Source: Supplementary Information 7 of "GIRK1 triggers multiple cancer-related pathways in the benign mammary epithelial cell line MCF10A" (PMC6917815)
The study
The authors make human mammary epithelial lines that stably overexpress GIRK1, from benign MCF10A and malignant MCF7 cells, and compare them with wild-type and eGFP control lines for gene expression, membrane potential, migration, wound healing, adhesion and proliferation.

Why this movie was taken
It is one of six example movies of the wound healing assay, one per line. The file has no descriptive caption; file order suggests wild-type MCF10A, but this is unsure and it could be another of the lines. Cells grown to 90% confluence were scratched with a pipette tip (gap about 1 mm), rinsed, and filmed in a single field by transmitted light. The paper states every 20 min for 24 h for MCF10A lines, or every 30 min for 36 h for MCF7 lines. The coloured overlay probably comes from the authors' ImageJ analysis macro: yellow covers the cell layer and red covers separate objects in the gap; the paper text does not explain the colours. No clock or scale bar is visible in the frames supplied.

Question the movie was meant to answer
Does the width of the scratch change over the recording, and if so, how fast and how evenly along its length?

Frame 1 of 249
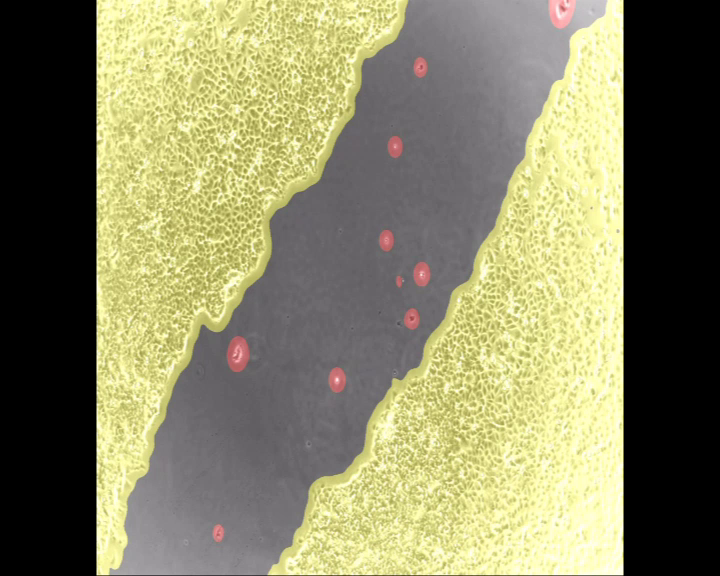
Two sheets of human mammary epithelial cells face each other across a strip of bare plastic where a pipette tip has torn their neighbours away. Within each sheet the cells are packed as a cobblestone of small polygons with refractile borders, as expected of an epithelium held together by cell-cell junctions. In other wounded epithelia, cells at the free edge polarise: Rac-driven actin pushes lamellipodia into the space, new integrin adhesions give traction, and junctions pass the pull to followers (PMC12884785), while division and spreading can add area. The study asks whether excess GIRK1, a potassium channel subunit, alters this behaviour; in earlier work full-length GIRK1 sped wound closure in MCF-7 (PMC4983040). Which line this is stays open: another wound movie of the set, with a similar gap, shows much larger, looser and often elongated cells, so wild-type MCF10A cannot be assumed here.

The wound looks fresh. Its margins are ragged with notches and small lobes, which reflects uneven tearing of the sheet, and I can make out no broad lamellipodia or leader cells. Bright rims along parts of the edge suggest cells still rounded or piled up by the scratch. The mask extends slightly beyond the visible cells, so the true gap is a little wider than drawn. The few isolated bodies in the gap are probably stranded cells or debris. The gap is open along its whole length, and one frame cannot show whether either sheet is moving.

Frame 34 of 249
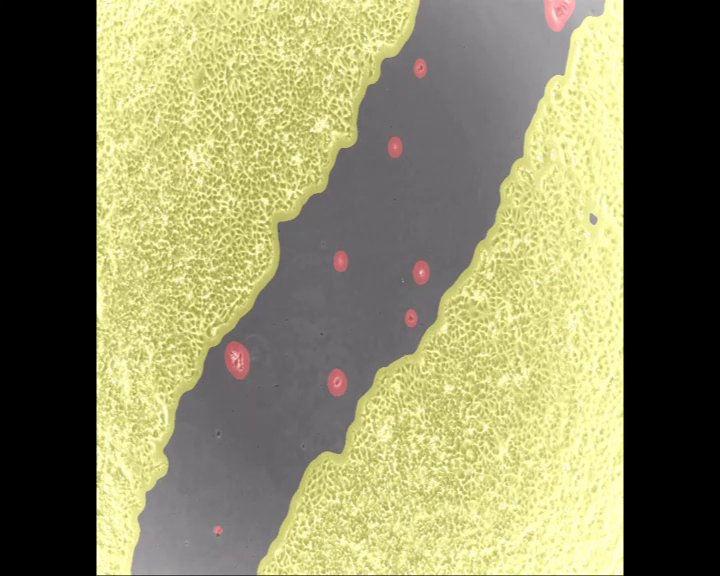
Both sheets have begun to move into the wound as connected epithelia. The gap has narrowed by roughly a fifth across the lower-middle stretch but by only about a tenth or less over the upper half, where the right-hand margin has scarcely moved. No cells break away from the edges and the cobblestone stays continuous behind them, so junctions are holding while edge cells probably crawl on new adhesions and pull their followers. Spreading or division could also add area; I cannot separate them here.

The left margin's deep notch and curled lobe smooth into the advancing front, and its bright rim fades, consistent with rounded or folded edge cells flattening onto the plastic. Elsewhere small blunt lobes form, so the advance is locally uneven.

Most isolated bodies stay compact and nearly fixed, while one shifts toward the left sheet without spreading, so it may be drifting. They contribute little to closure. The file repeats each image three or four times, so this interval holds nine new images: about 3 hours on the MCF10A schedule or 4.5 hours on the MCF7 one. Mean gap width has fallen by about 13%, or roughly 4% or 3% of the starting width per hour.

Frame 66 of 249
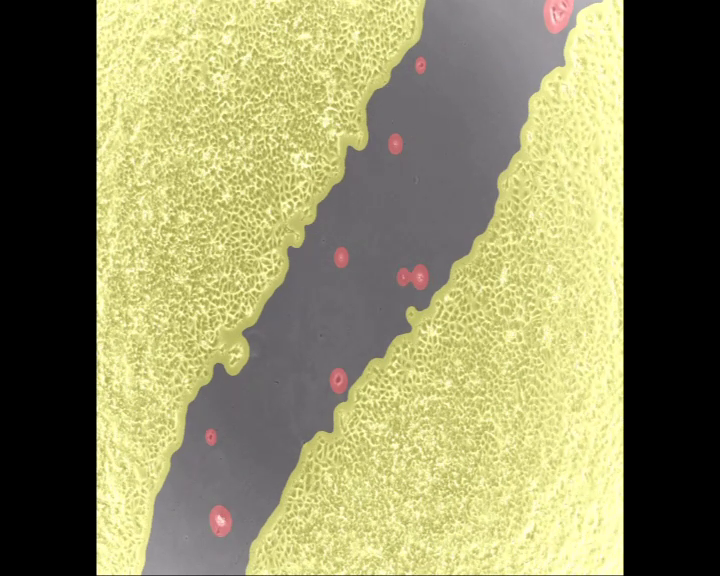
Both sheets keep advancing as joined epithelia, and closure stays uneven: the gap loses roughly another tenth across its upper half but about 15–25% lower down, where both margins gain ground. Cobblestone cells just behind the edges are now more clearly outlined than those deeper in, which suggests they are flattening out of the crowded sheet and adding area alongside crawling; the deeper cells are too poorly resolved to show that the edge cells are larger. I see no cells detaching to migrate alone.

The left margin becomes more scalloped as small blunt lobes project and persist. Some edge cells probably gain traction ahead of their neighbours, though these are not clear leader-led fingers.

The left sheet reaches the large bright body beside it, and the right sheet reaches a small one. Both hold nearly still while the margins arrive, so the sheets overtake them rather than being joined by migrating cells. The mask then counts them as sheet, slightly exaggerating local closure. Another body crosses the upper gap within five successive images without spreading, too fast for crawling, so it is probably loose and floating. A bright clump also lands in the open gap near the lower end between one image and the next, so material shed elsewhere is still settling into the wound.

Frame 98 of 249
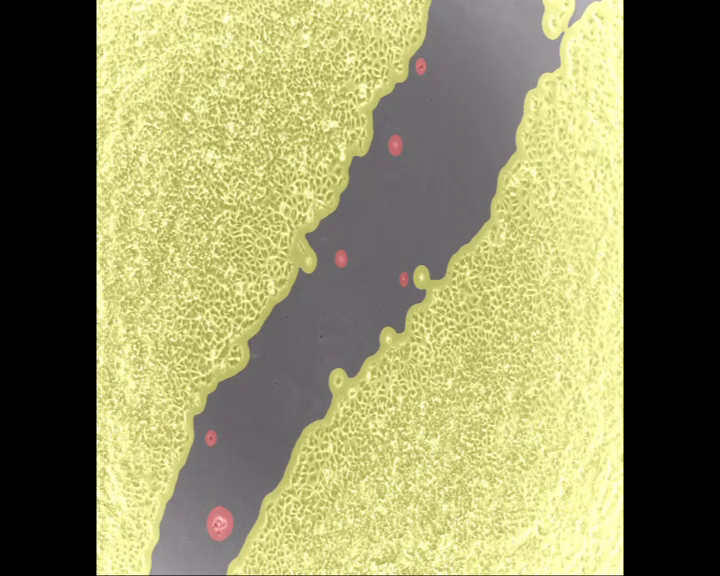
Both sheets keep advancing as intact epithelia at a slightly slower pace, and the bias along the wound persists: the gap loses roughly another 5–10% over much of its upper half but about 10–20% through the lower half, where both margins gain ground. No edge cell migrates away alone. Clearly outlined cells still lie behind the fronts, so flattening probably continues to supply area alongside crawling.

The left sheet now closes around the big bright body it had reached, filling the notches on either side until the front is nearly smooth there. The body dims and breaks up into cell-like outlines that blend with its neighbours, so it was probably a clump of living cells rejoining the sheet. Such concave spots are probably filled by neighbours advancing together, perhaps helped by contractile actin along the edge, which this movie cannot show.

The right sheet meets two more bodies that barely move or spread, overtaking them rather than recruiting migrants. A third rounded body appears at its edge and persists; it could be a rounded cell or settled debris. Counting these bodies and the clump at the top as sheet makes the gap look narrower locally.

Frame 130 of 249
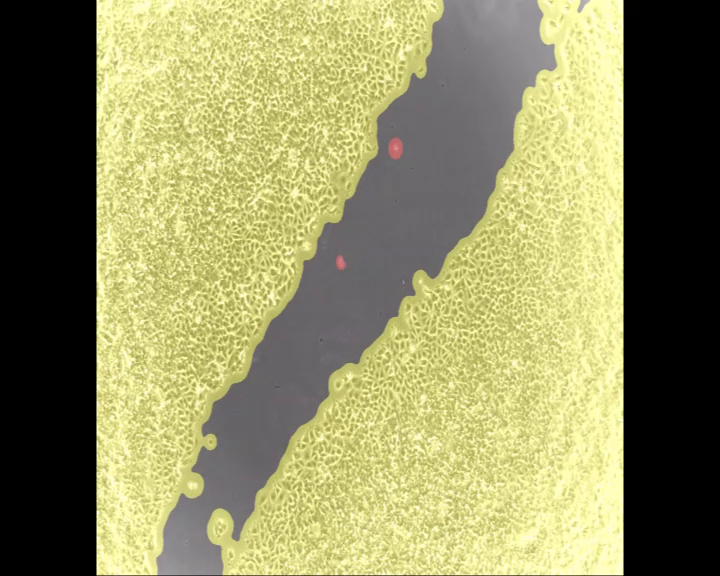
Both sheets keep closing the wound as joined epithelia, and the bias along its length persists. The gap loses roughly another 6–14% across most of its upper half and about 11–20% through the lower-middle stretch, with the left margin now gaining well near the top too. The much larger losses read near the bottom are inflated by rounded bodies counted as sheet. Edge cells still have neighbours behind them and none migrates away, so junctions probably keep coupling followers to the crawling front.

The left front straightens as its mid-wound projection is taken in and the recess below the blunt lobe fills. Bright cells behind that lobe come and go; they may be rounding to divide or dying, but I cannot follow daughters.

Isolated bodies near the left sheet hold still until it reaches them, again without spreading. Rounded bodies also appear at both lower margins. The left one is first seen free in the gap and lodges against the edge in the next image, then persists without flattening, so it is more likely settled from above than pushed out of the sheet. The right one links the large, stationary clump to the sheet only in the mask, exaggerating local closure.

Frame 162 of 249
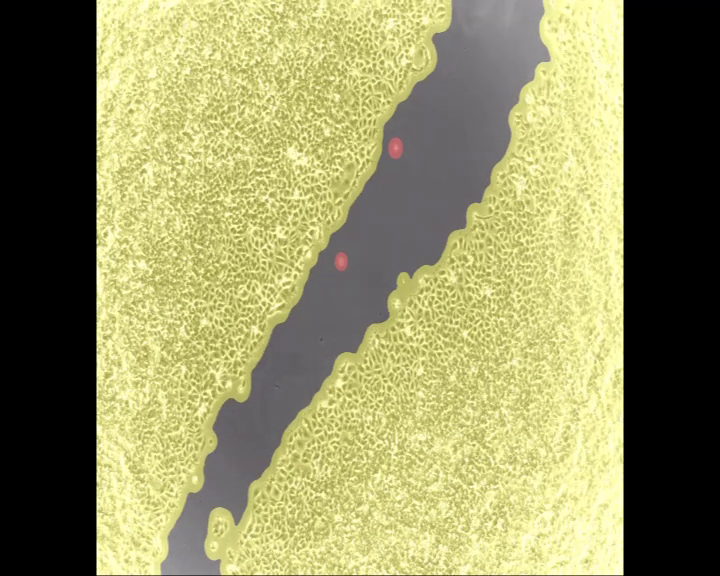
Both sheets keep crawling inward as joined epithelia, and closure is still faster lower down. The gap loses roughly another 7–18% over its upper half and about 17–27% through the lower-middle stretch, where both margins gain ground. No edge cell breaks away, so junctions are probably still passing the pull of the front to followers.

The left front straightens along its upper and middle length. Below, the blunt lobe keeps projecting over a recess that fills only slowly, probably reflecting unequal local traction.

A bright rounded cell on the mid-left margin persists through most of the interval, then disappears as the front becomes smooth. It may have divided and reflattened, or detached; no daughters are traceable.

The right sheet absorbs its large edge body and reaches a stationary speck newly counted by the mask. Another rounded body appears beside that speck. Near the lower end, the clump that settled earlier has dimmed and now shows several cell-like outlines, so it is probably living cells attaching and flattening where they landed. A further rounded body lodges beneath it, and the mask joins both to the right sheet, exaggerating local closure.

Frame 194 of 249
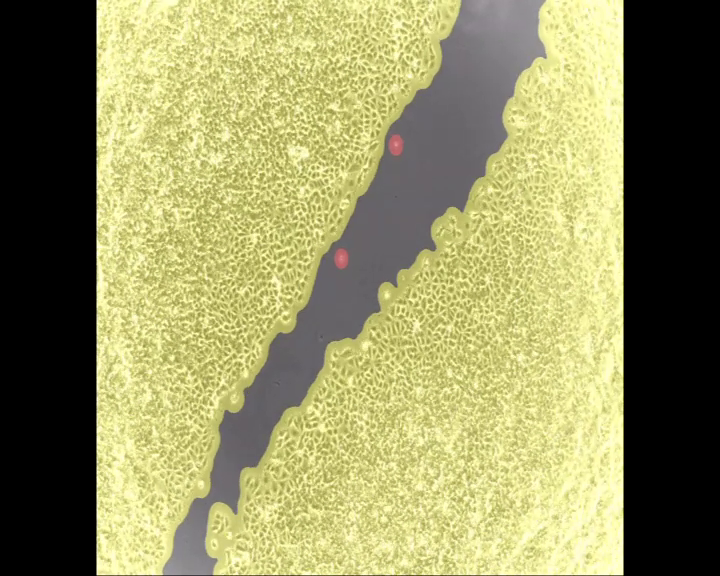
Both sheets keep crawling inward as joined epithelia, and closure remains uneven. The gap loses roughly another 8–18% over most of its upper part, but about 18–28% through the middle and lower-middle stretches, and more where a new blunt lobe advances from the lower right margin. The wound is still open along its whole length.

The right sheet does most of the closing in the upper-middle wound, while the left edge there barely advances toward the two stationary bodies. The left sheet gains further down, where a new small lobe forms and the old lobe's recess becomes shallower. Traction probably varies among neighbouring edge cells.

A broad rounded lobe grows from the mid-right margin late in the interval. It enlarges step by step over about four images, roughly 1 to 2 hours, and cell-like outlines inside it run back into the sheet. A small group of edge cells has therefore probably pushed ahead together, though no lamellipodium is resolved. Just below it, a bright body moves inward with the front, unlike the fixed bodies overtaken earlier, so it is probably attached to the sheet or a rounded edge cell.

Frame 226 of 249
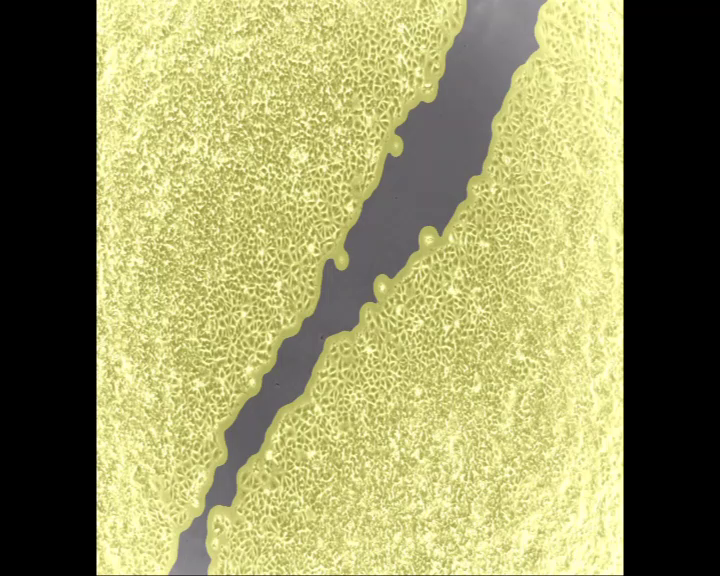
Both sheets keep crawling inward as joined epithelia, but the fronts now advance very unequally. The gap loses roughly 22–35% along much of its lower-middle length and 16–23% below the top, where the left sheet pushes out a new lobe with bright, rounded cells and the right edge straightens. Between these stretches it loses only about 5–12%, as both edges slow. Near the bottom, the left sheet almost meets the right-hand lobe built on the settled clump, whose cells now look much like their neighbours, though the wound stays open throughout.

The mid-right lobe is absorbed as the sheet beside it catches up, so that group of cells gained only a temporary lead. A few bright cells stay at its former tip, reduced to one compact, rounded body by the end. The bright body just below shifts only slightly while the front catches up, so its attachment is less certain than I suggested.

The two isolated bodies by the left sheet stay fixed and unspread; only the mask joins them. On the lower left, a rounded body apparently slides along the margin, then vanishes as the edge smooths; it may have flattened or detached.

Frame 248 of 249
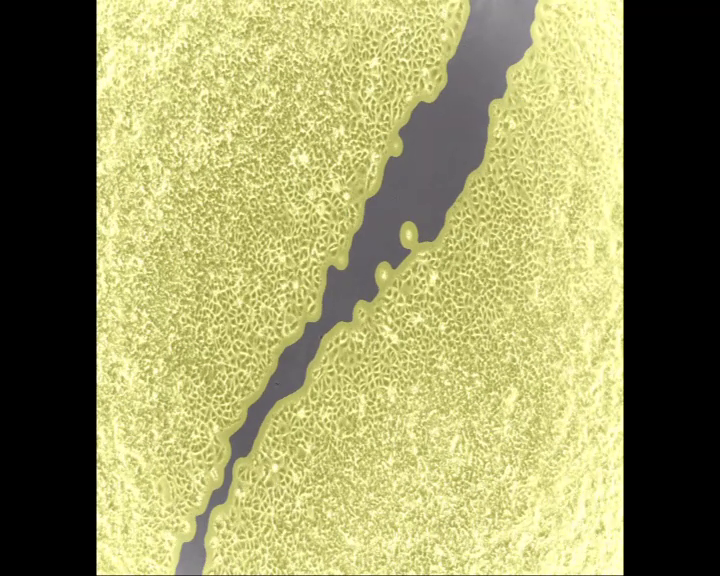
By the last frames, both sheets are still crawling inward as joined epithelia, and the wound ends narrowed to about a quarter of its starting width but open along its whole length. In this shorter interval, the gap loses roughly 25–55% over much of its lower third, about 10–15% near the top and only about 6–9% in parts of the upper-middle stretch. The narrowest point hardly closes. Instead, the right sheet fills the notch above the lobe built on the settled clump, probably as its edge cells draw level with that outpost.

The upper-left lobe holds its ground while its bright cells fade, probably by flattening. A rounded lobe appears on the opposite margin and persists.

The compact mid-right body moves off the edge into the gap, then settles without spreading, while the body below it shifts along the margin. Loose or weakly attached rounded cells fit better than crawling ones. The left sheet finally reaches its two fixed bodies. Division, spreading and crawling remain inseparable here, and without other lines this field cannot show any GIRK1 effect.

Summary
A scratch removes neighbours from two mammary epithelial sheets, and both sheets move into the gap without losing continuity. In other epithelia, edge cells crawl on Rac-driven lamellipodia while junctions pull followers along (PMC12884785). The continuous cobblestone and absence of solitary migrants fit that mechanism here, although no protrusion, adhesion or GIRK1 signal is visible. At frame 1 the margins are ragged, and by frame 34 both are moving. By frame 66 clearly outlined cells lie behind the fronts, so flattening probably adds area; division may too. Mean gap width falls to about 74% of its starting value by frame 66, 54% by 130, 37% by 194 and 24% by 248. Blunt lobes repeatedly form and some are later absorbed as neighbours catch up. Most isolated bodies stay compact until the sheets reach them, but two clumps dim, develop cell-like outlines and merge with the sheets. At frame 248 the wound is still open along its whole length, with only a slender neck near the bottom. The file holds 70 distinct images, each repeated, so it spans about 23 hours on the MCF10A schedule or 34.5 hours on the MCF7 one; the image count cannot tell which.

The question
This movie answers it largely. The scratch clearly narrows, as frames 1, 66, 130, 194 and 248 show. Closure slows gradually: these intervals remove about 26, 20, 17 and 13% of the original mean width, the last being shorter, so the rate falls by a little over a third. Overall the gap loses about 3.3% of its starting width per hour if the line is MCF10A, or 2.2% if MCF7. Taking the stated 1 mm gap at face value, that is about 17 or 11 µm per hour for each edge. Closure is uneven along the wound: the upper half loses about 55–75% and the lower half mostly 75–95%. A narrower start explains some of this at the very bottom, but the lower-middle began about as wide as the upper-middle and still lost more absolute width. Rounded bodies counted as sheet bias local widths, especially near the bottom.

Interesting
First, neighbouring stretches of one sheet advance at different rates, especially in frames 194–248. Local cell density, traction or scratch damage to the substrate could cause this. The difference is clear, the cause a guess. Density maps, traction microscopy and replicate scratches on coated plastic would test it.

Second, the zone of well-outlined cells behind the fronts deepens, on the right from roughly a sixth of the starting gap width at frame 66 to nearly half at 130 and more by 248. In MCF10A wounds the band of moving followers also widens with time (PMC12884785), so flattening or movement may travel back from the edge. The deepening is clear, but deeper cells are poorly resolved, so I cannot show that cells enlarge. Segmenting raw images with a junction or nuclear label, with and without a division blocker, would separate spreading from proliferation.

Third, bright rounded bodies appear at the margins and in the gap. One clump lands near the lower end just before frame 66, then flattens into cell-like outlines and becomes the right-hand lobe at the neck, so resettled living cells probably contribute a little to closure. Other bodies never spread and may be mitotic, dying or extruded cells, or debris. A histone reporter with a caspase dye and faster imaging would distinguish these.

